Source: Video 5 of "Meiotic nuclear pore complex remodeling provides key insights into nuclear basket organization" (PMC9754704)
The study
The authors film fluorescently tagged nucleoporins, the proteins that make up nuclear pore complexes, in living budding yeast (Saccharomyces cerevisiae, SK1 background) going through meiosis, and compare nucleoporins from different parts of the pore complex.

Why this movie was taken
It is one of a set in which one nucleoporin at a time is followed relative to chromatin. This cell (strain UB13503) carries Pom34-GFP, a transmembrane nucleoporin, and Htb1-mCherry, a histone marking chromatin. No mutation or drug treatment is described for it. Two panels show the same field: left, a merge, apparently with GFP in green and Htb1-mCherry in magenta; right, a single channel in grey, apparently GFP. The colours and panels are not labelled. Widefield maximum intensity projections over 8 µm, one image every 5 min, 46 frames, played at four frames per second, at 30°C in sporulation medium. No clock is printed. Scale bar (left panel) 2 µm.

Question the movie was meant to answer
Where is Pom34-GFP, relative to the chromatin, as the cell goes through meiosis, and does its distribution change?

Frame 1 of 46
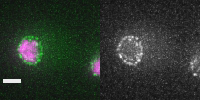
Budding yeast meiosis is closed: the nuclear envelope stays intact while one diploid nucleus goes through two divisions, and the four chromatin sets are then packaged into spores. Transport across that envelope depends on nuclear pore complexes, large channels set where the inner and outer membranes fuse. Pom34 spans the membrane there and, with Pom152 and Ndc1, helps anchor the pore. Pom34-GFP therefore reports where the pore's membrane ring is, while the histone Htb1-mCherry marks the chromosomes. The experiment asks whether this anchored component travels with the chromatin into the daughter nuclei or parts from it at some stage.

For now the cell holds one undivided nucleus, about 3 µm across, so neither division has separated the chromatin. It could be in meiotic prophase I or already in metaphase I, because a histone marker alone does not show the spindle or the paired chromosome axes. Pom34 forms a punctate ring all around the chromatin, as expected for pores distributed through the envelope. The bright dots are probably clusters of pores, since single pores lie too close together to resolve. Chromatin fills most of the nucleus but leaves a gap under the envelope on one side, possibly the nucleolus, which is poor in histone signal. The weak haze beside the nucleus is probably cytoplasmic background or autofluorescence. A neighbouring nucleus, partly in view, also has Pom34 puncta at its edge.

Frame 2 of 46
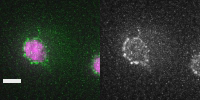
The nucleus is still undivided, but within 5 min it has shifted by about 0.6 µm, its outline has changed, and the Pom34 puncta are arranged differently around it. The cytoplasmic haze hardly moved, so most of the shift is motion within the cell. In zygotene and pachytene, in other work on budding yeast, actin-based transport pulls on telomeres through a protein bridge across the envelope, moving chromosomes and distorting the nucleus (PMC8656277). That could apply if this cell is in mid-prophase; in a cell preparing for metaphase I, spindle positioning or cytoplasmic flow would be the more likely mover. Actin, telomeres and spindle are all unlabelled, and puncta cannot be followed individually at this interval.

A short, faint string of Pom34 signal now reaches outward from the envelope, ending in a dot without detectable chromatin, and a weaker fringe trails off on the opposite side. These could be brief envelope protrusions or Pom34 in connected ER; one frame cannot decide. Most Pom34 still encircles the chromatin, so there is no sign yet of the pore's membrane ring parting from it.

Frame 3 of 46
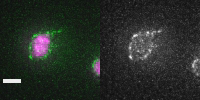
The nucleus is still undivided and is being moved and reshaped, with its envelope now drawn out to one side. It has shifted by a further 0.9 µm or so, and its chromatin has become narrower. The neighbouring nucleus moved slightly in a different direction, so drift of the whole field cannot explain this, though rotation of the cell still could. The force is unlabelled: actin pulling on telomeres is one candidate if the cell is still in prophase, and spindle or cytoplasmic forces are others.

Pom34 puncta now form a tail about 1 µm long that runs off the envelope almost tangentially, is brighter than the earlier string and contains no detectable histone. Its continuity with the rim, and dots nearly as bright as those on the rim, favour a drawn-out envelope carrying pores, although Pom34 in connected ER remains possible. It points in a new direction, so the earlier string has either swung round or been replaced; 5 min sampling cannot tell which. Most Pom34 still encircles the chromatin.

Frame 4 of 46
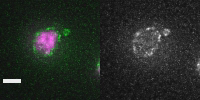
The nucleus is still undivided, but the Pom34 tail has been replaced by a small hollow ring about 0.7 µm across, lying just off the envelope on the same side. It contains no detectable histone. A string of puncta rounding up within 5 min is what a drawn-out piece of envelope might do if tension on it relaxed and it swelled into a bleb. That strengthens the envelope-protrusion reading over a simple ER strand, although the tail could instead have curled into a loop. A gap separates ring and rim, but a thin neck poor in Pom34 would go undetected, so pinching off is not established.

The chromatin is now wedge-shaped, leaving a histone-poor pocket beneath part of the envelope, so the nuclear contents are still being rearranged. Over the last 15 min the nucleus has travelled about 2 µm, from one side of the cytoplasmic haze toward its middle, while the haze itself moved only about 0.6 µm. Drift may contribute, since the neighbouring nucleus also shifted, but most of this is movement inside the cell. Such centring could precede division, though what moves the nucleus is unlabelled. Most Pom34 still surrounds the chromatin.

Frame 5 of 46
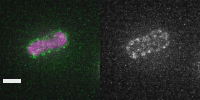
The nucleus has stretched within 5 min from a rounded body into a capsule; its Pom34 outline is about 5 µm long and 2.6 µm wide, and its chromatin now bulges at both ends with a narrower, dimmer waist between them. This two-ended pattern suggests early anaphase I, with an elongating spindle pushing the poles apart as homologs separate inside the closed envelope. The spindle is unlabelled and the chromatin is still continuous, so some other deformation remains possible until the lobes part. If this is anaphase, the cell was probably already in or near metaphase I over the previous frames: in other yeast work, cells took about an hour to go from pachytene to metaphase I (PMC10987528), which leaves little room for mid-prophase telomere pulling here.

Pom34 puncta line both ends and the flanks, so the pore's membrane ring is stretching along with the envelope rather than staying behind. The detached-looking hollow ring is no longer visible. A bleb still joined to the envelope could have been drawn back in, but loss of the ring by other means cannot be excluded.

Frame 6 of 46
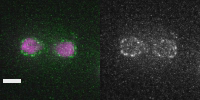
The cell has separated its chromatin into two masses, now about 4 µm apart centre to centre, and the dim waist no longer joins them. This supports anaphase I, with homologs parted within one 5 min interval, and makes a prophase deformation of the previous frame unlikely. Spindle elongation is probably the driver, since the pair now spans about 6 µm end to end. One mass has a faint taper pointing toward its sister, perhaps trailing chromosome arms or late-separating rDNA.

Pom34 puncta ring both masses, so the pore's membrane ring is partitioned with the chromosomes in this division, with no obvious pool left behind. Only sparse, weak puncta lie between them. These could sit on a thin envelope bridge still linking the lobes, so separated chromatin does not prove the nucleus itself has divided. A few dots just outside one nucleus may mark a small envelope protrusion or Pom34 in ER.

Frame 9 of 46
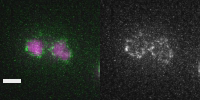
The cell has finished separating its homologs and is now probably between the two divisions. The chromatin masses have drawn back from about 4 µm to just under 3 µm apart, mostly in the first 5 min, and have then held that spacing. Fast recoil followed by a plateau is what one would expect if the anaphase I spindle had disassembled and stopped pushing the two lobes apart, with an elastic envelope bridge still joining them. This fits the single, lobed nucleus known from electron microscopy of yeast meiosis, although rotation or cell confinement could also bring the masses together.

Pom34 still surrounds both masses, so the pore's membrane ring has stayed with the chromatin through meiosis I. Its puncta are now less even, with brighter patches on one nucleus's outer side and on the other's side facing its sister; this may be only momentary clustering. The latter's chromatin has become two-lobed, possibly early meiosis II, but comparable distortion came and went earlier.

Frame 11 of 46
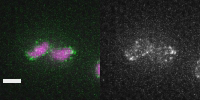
The cell is probably approaching meiosis II, with its lobed nucleus being stretched and reshaped. Over the last 10 min both chromatin masses have become more elongated, but not together: one reached about 2.7 µm long first and has since held or shortened slightly, while the other has just lengthened to about 2.4 µm and narrowed to little more than 1 µm. Two young spindles, lying at slightly different angles, could do this, but unequal timing leaves general deformation of the nucleus just as possible. Neither mass has split, so anaphase II is not established. The earlier two-lobed shape disappeared within 5 min, so it was probably transient.

Just before the second mass lengthened, Pom34 traced a wide contour arching over chromatin-free space toward the sister mass, with puncta where the two outlines met. That supports a single lobed nucleus holding more nucleoplasm or nucleolus than the histone shows. The empty arc is now much less evident, and Pom34 lies closer to the chromatin, brightest at the masses' outer ends. Puncta also persist along the flanks and near the junction, so this unevenness does not yet show the pore's membrane ring separating from chromatin.

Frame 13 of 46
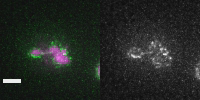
The cell is still reshaping a nucleus that appears to be one connected, lobed body, and anaphase II is not yet evident. The mass farther from the neighbouring cell was first drawn out within 5 min into a small lobe and an arched stretch reaching its sister. Five minutes later that connection has thinned, leaving lobes about 2 µm apart. A spindle parting sister chromatids could do this, but only one mass is affected, and the inner lobe now merges with the other mass in projection, so chromatin ownership is uncertain. A passing stretch of the lobed nucleus, perhaps around metaphase II, explains it equally well, and the rejoining of the two masses' chromatin fits a nucleus that never divided after meiosis I.

A faint thread, about 1 µm long and carrying both Pom34 and weak histone signal, still joins the small lobe to the rest, probably a narrow envelope tube with trailing chromatin. Pom34 is now uneven, forming a bright crescent along one flank of the small lobe and clusters around the merged masses. In other yeast work, core nucleoporins are left outside the gamete nuclei from anaphase II onward (PMC6711709), but here Pom34 remains mostly beside the chromatin, so exclusion is not evident.

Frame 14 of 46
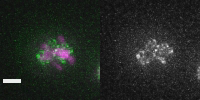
The cell is in anaphase II, and the pore's membrane ring is now parting from some of the chromatin. The drawn-out lobe has been pulled back in, and four small, dim chromatin lobes have emerged within 5 min around two central masses. They pair into two roughly parallel axes, each about 2.5 µm long and crossing one central mass, as expected if two spindles are pushing sister chromatids apart.

Most Pom34 puncta remain around the central masses, including an arc over space poor in histone between two lobes. The lobe tips carry little or none, unlike the masses in meiosis I. Pores are probably held back in the central envelope while pore-poor envelope enters the future gamete nuclei. In other yeast work the pore mass stops at the lips of the growing prospore membranes and exclusion fails without those membranes (PMC6711709); they are unlabelled here, so their role in this cell is inferred. Weak Pom34 at the tips could be missed, and roughly three quarters of the histone signal is still inside the Pom34-rich region.

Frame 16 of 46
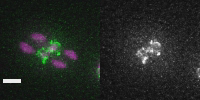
The cell has carried anaphase II through, and most of its chromatin has now left the pores' membrane ring behind. The four lobes have grown as the central histone dimmed, and the two pairs have spread from roughly 2.6 µm to 3.5 and then 4 µm apart. Most of this transfer fell in the first 5 min. Each lobe is elongated along its pair's axis, as expected if spindles are still pushing.

Pom34 has gathered into a more compact, brighter body between the pairs, with no clear signal around any lobe. This strengthens the retention reading and contrasts with meiosis I. A barrier at the lobe necks remains a guess. In other yeast work, a nuclear compartment excluded from the gametes holds core nucleoporins and nucleolar material, and is later destroyed. The residual central histone could be trailing chromatin, perhaps rDNA, or unincorporated histone. Sparse Pom34 at the lobes could be missed, and their envelope is unlabelled.

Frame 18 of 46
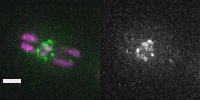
The cell is still driving anaphase II apart while the pores' membrane ring stays behind. The two lobe pairs have separated steadily, from about 4 to 4.6 µm over 10 min. The lobes farther from the Pom34 body have lengthened, and one trails a faint chromatin tail toward the centre, as expected if its pole is pulling on lagging chromosome arms. The lobes of the other pair have come closer together, perhaps because the spindles have swung or the cell has tilted.

Pom34 has gathered from two joined clusters into one body about 2 µm across, its puncta encircling weak residual histone. This suggests that the membrane left by both spindles is collecting into a single excluded compartment.

Faint Pom34 now also appears at some lobes, as a weak arc over one and a dot at the outer end of another. This could be a little Pom34 carried over or newly inserted there, or ER signal. It is close to background, so it needs to persist before it counts as return.

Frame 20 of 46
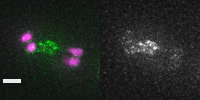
The cell appears to be ending anaphase II, and a little Pom34 is now appearing at the new gamete nuclei. The pairs parted from about 4.6 to 5.2 µm in the first 5 min, then held, while the chromatin shortened and brightened. Two lobes are nearly round, about 1.2 µm across; the other two keep faint inward tapers, as if still drawing in trailing chromatin. Spindle disassembly and recoil of the arms would explain this, although the spindle is unlabelled.

The histone within the Pom34 body has almost gone, favouring trailing chromatin that was finally withdrawn over a persistent nuclear remnant. Most Pom34 stays outside the gamete nuclei, in a bright clustered body now stretched toward the rounder pair.

Weak puncta persist at that pair and have spread around the other, so the earlier faint signal was probably genuine. They could be newly made Pom34, a carried-over fraction or ER signal; their presence does not prove complete pores.

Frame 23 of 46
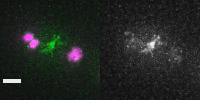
The four gamete nuclei have stopped moving apart, while the excluded nuclear remnant is collapsing. Pom34 first withdrew from the rounder chromatin pair into a rounded, punctate body. It then drew into a bright core under 1 µm wide, with thin arms reaching about 2.7 µm end to end. The separate puncta have largely merged, as might happen if leftover envelope were crumpling or breaking up after losing its chromatin, perhaps squeezed by closing prospore membranes, which are unlabelled. The core is still bright, so this is compaction more than clear destruction of Pom34.

The pairs remain about 5 µm apart and the chromatin tapers have largely gone, consistent with finished anaphase II. The nuclei of the farther pair now overlap as one mass, probably because one lies behind the other rather than because they fused.

Weak Pom34 around both pairs has not only persisted for 15 min but strengthened, and it briefly outlined the rounder pair. It peaks at the edge of the chromatin, where an envelope would be. This supports a genuine small gamete pool that is still filling, though whether it is new, inherited or partly in perinuclear ER remains open.

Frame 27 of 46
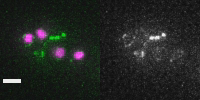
The four gamete nuclei have rearranged abruptly, and the excluded nuclear remnant has come apart into fragments. For 15 min little changed, except that the farther pair opened into two nuclei, confirming that they had only overlapped. Within the next 5 min the nuclei within each pair spread to about 1.5 and 2.1 µm apart, and the pairs drew closer. Closure of the prospore membranes, letting young spores round up and repack, could explain so sudden a shift; those membranes are unlabelled, and rotation of the cell may contribute.

The Pom34 core, which had briefly carried a small loop, is now a bright broken string and a separate weaker cluster about 2.4 µm away, both clear of chromatin. Squeezing between spores and vacuole could shear the remnant this way. Its fragments remain bright, so destruction is not yet evident.

Pom34 now forms an arc-like outline around one gamete nucleus and fainter ones at the farther pair. That favours a true envelope pool over diffuse ER, though its origin remains open.

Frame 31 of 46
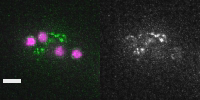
The excluded nuclear remnant is breaking into smaller pieces, while the four gamete nuclei keep shifting slightly. Over 20 min, the thick Pom34 string first loosened into knots, passed through dots and tiny hollow rings, and is now a thinner beaded chain with a faint patch beneath it. The separate cluster has likewise resolved into several puncta. Leftover envelope breaking into vesicles would explain the rings and beads; in electron micrographs of other yeast cells this compartment is often fragmented into several envelope-bound regions (PMC6711709). The chain's brightest parts have dimmed, but total Pom34 outside the gametes fell by less than about 10%, so rearrangement explains this better than clear Pom34 loss. In other yeast work, vacuolar lysis destroys this remnant; the vacuole is unlabelled here.

The chromatin masses stay compact. The pair of gamete nuclei nearest the separate cluster opened to about 2.2 µm within 5 min and then closed to 1.4 µm, while the other pair stayed about 2 µm apart, so the earlier abrupt rearrangement was followed by local jostling rather than continued separation. Weak Pom34 briefly traced a nearly complete ring around one gamete nucleus and persists patchily at others, further supporting a small envelope pool. There is still no strong return of Pom34 to the gametes.

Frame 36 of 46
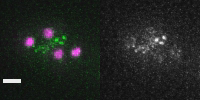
The four young gamete nuclei now each carry a weak Pom34 signal, while the excluded nuclear remnant keeps fragmenting but has not been cleared. Speckled, partial rims recur around all four chromatin masses and are clearest at the two outermost, which supports a small gamete envelope pool. They remain much fainter than the excluded pieces.

Between the nuclei, the beaded Pom34 chain has contracted into about three bright, separate puncta, probably vesicles or compact membrane fragments. The other cluster alternated between dots and a short bright bar, then spread into weaker dots, with faint Pom34 linking the two groups. Its latest dimming has lasted only one frame, so it does not yet show destruction, and nothing indicates vacuolar lysis.

The nuclei nearest that cluster reopened from about 1.4 to 2.1 µm within 10 min and then stayed at 2.1–2.3 µm, while the other pair stayed about 2 µm apart. The young spores thus still shift against each other; spore rounding or cell rotation could explain this.

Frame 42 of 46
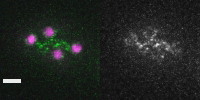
The excluded nuclear remnant is spreading into smaller, dimmer pieces, but its Pom34 is being redistributed more than lost. Over 30 min its three bright puncta faded and loosened, passed through a curled, hollow form about 0.7 µm across and then two short bars, and broke into a beaded network reaching between the outermost gamete nuclei. The curl again fits membrane sheets or vesicles opening and reforming. The brightest spots dimmed by about a fifth, yet the total Pom34 signal outside the gametes stayed within about 10%, so spreading over more pieces accounts for the dimming. The other cluster brightened again after its brief fading. There has been no abrupt loss of the kind expected from vacuolar lysis, which in other yeast work clears this pool only several hours after the divisions (PMC6711709).

The gamete nuclei stay compact and nearly in place. Weak Pom34 rims still flicker around them, including an arc around one inner nucleus. Their brightness has changed little, so they look closer to the remnant mainly because the remnant's spots have dimmed, and clear further recruitment to gametes is not shown.

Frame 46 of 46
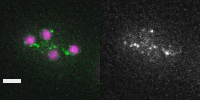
The excluded nuclear remnant is still coming apart as the movie ends, without being cleared. Its Pom34 network gathered into a few blobs, two of which have sat beside the outermost gamete nuclei for at least 10 min. A beaded chain linked them again, and in the last 5 min that chain has thinned to a few dots, leaving the two clumps more isolated. Membrane fragments that repeatedly join and separate could do this, although focus may exaggerate it.

The clumps lie mainly on the remnant-facing sides of those nuclei, so they are more likely displaced remnant than Pom34 recruited to gametes. One dot has stayed for 20 min beside an inner nucleus, away from the remnant, and has brightened; it could be gamete-associated pores or a stray fragment.

The gamete nuclei remain compact, with only patchy Pom34 rims that have not grown clearly since shortly after anaphase II. Pom34 thus followed chromatin through meiosis I, then mostly parted from it in anaphase II, and a small gamete pool built up afterwards. Abrupt clearance was not seen, but in other yeast work it comes several hours after the divisions (PMC6711709), and filming stops less than 3 h after anaphase II began.

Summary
Yeast meiosis keeps its nuclear envelope intact, so the dividing nucleus must decide which envelope components its gametes inherit. Pom34 helps anchor pore complexes in that envelope. At 0 min, Pom34 puncta encircled one undivided nucleus, which moved toward the middle of the cell over the next 15 min. The nucleus stretched at 20 min and its chromatin separated at 25 min, with Pom34 around both masses, as expected for anaphase I. The masses then recoiled, probably still within one lobed nucleus, which was stretched and drawn together again before the next division. At 65 min, four chromatin lobes emerged in anaphase II, while most Pom34 stayed around the central masses. By 75 min about three quarters of the histone signal had left that region, and by 95 min over 90%. The Pom34-rich remnant collapsed at about 110 min, then broke into bright fragments by 130 min. These repeatedly gathered and dispersed until 225 min; their brightest parts dimmed, but their total fell only about 20% from 110 to 215 min, without abrupt clearance. Weak Pom34 rims built up at the gamete nuclei from about 85 to 110 min and then changed little. Spindles, spore membranes and vacuole are unlabelled, so the forces involved are inferred.

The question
Yes, the distribution changes. Pom34 surrounds the chromatin before division (frame 1) and both masses through meiosis I (frame 6). In anaphase II it parts from the chromatin: frame 14 shows lobes emerging with little or no Pom34, and frames 16–20 show most of it left between the four masses. It then fragments outside them (frames 23–46), while a weak pool borders the gamete nuclei (clearest in frames 27–29). The movie answers clearly for the bulk of Pom34 in this one cell. It answers only partly for the gamete pool's origin and the remnant's fate, because the signal is faint, the gamete envelope is unlabelled and filming ends with fragments remaining.

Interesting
1. A small gamete pool of Pom34 appeared after most had been excluded. It was barely detectable at 75 min, rose until about 110 min and peaked at the chromatin's edge, as envelope protein would. It could be inherited, newly made or partly in perinuclear ER; other work on core nucleoporins also left new synthesis and return unresolved (PMC6711709). I am fairly sure it exists, but not where it comes from. Photoconverting tagged Pom34 before anaphase II would separate old from new, and an ER marker would test the last option.

2. The remnant fragmented and regrouped for over 90 min without abrupt loss. Electron microscopy in other work shows this compartment often broken into several envelope-bound regions, and clearance comes only several hours after the divisions, with vacuolar lysis (PMC6711709), so this movie probably ends before it. Fragmentation is clear; its cause, and whether the slow dimming means degradation or bleaching, are not. Longer filming with vacuole and membrane markers, with and without vacuolar proteases, would test this.

3. Before division, a Pom34 tail without detectable histone was followed by a hollow ring that vanished within 5 min (frames 3–5). Some force might draw out pore-bearing envelope, but the link between tail and ring is only moderately likely. The timing, 5–10 min before anaphase I, makes mid-prophase telomere pulling an unlikely source. Faster 3D imaging with envelope and spindle markers, with and without actin disruption, would test it.

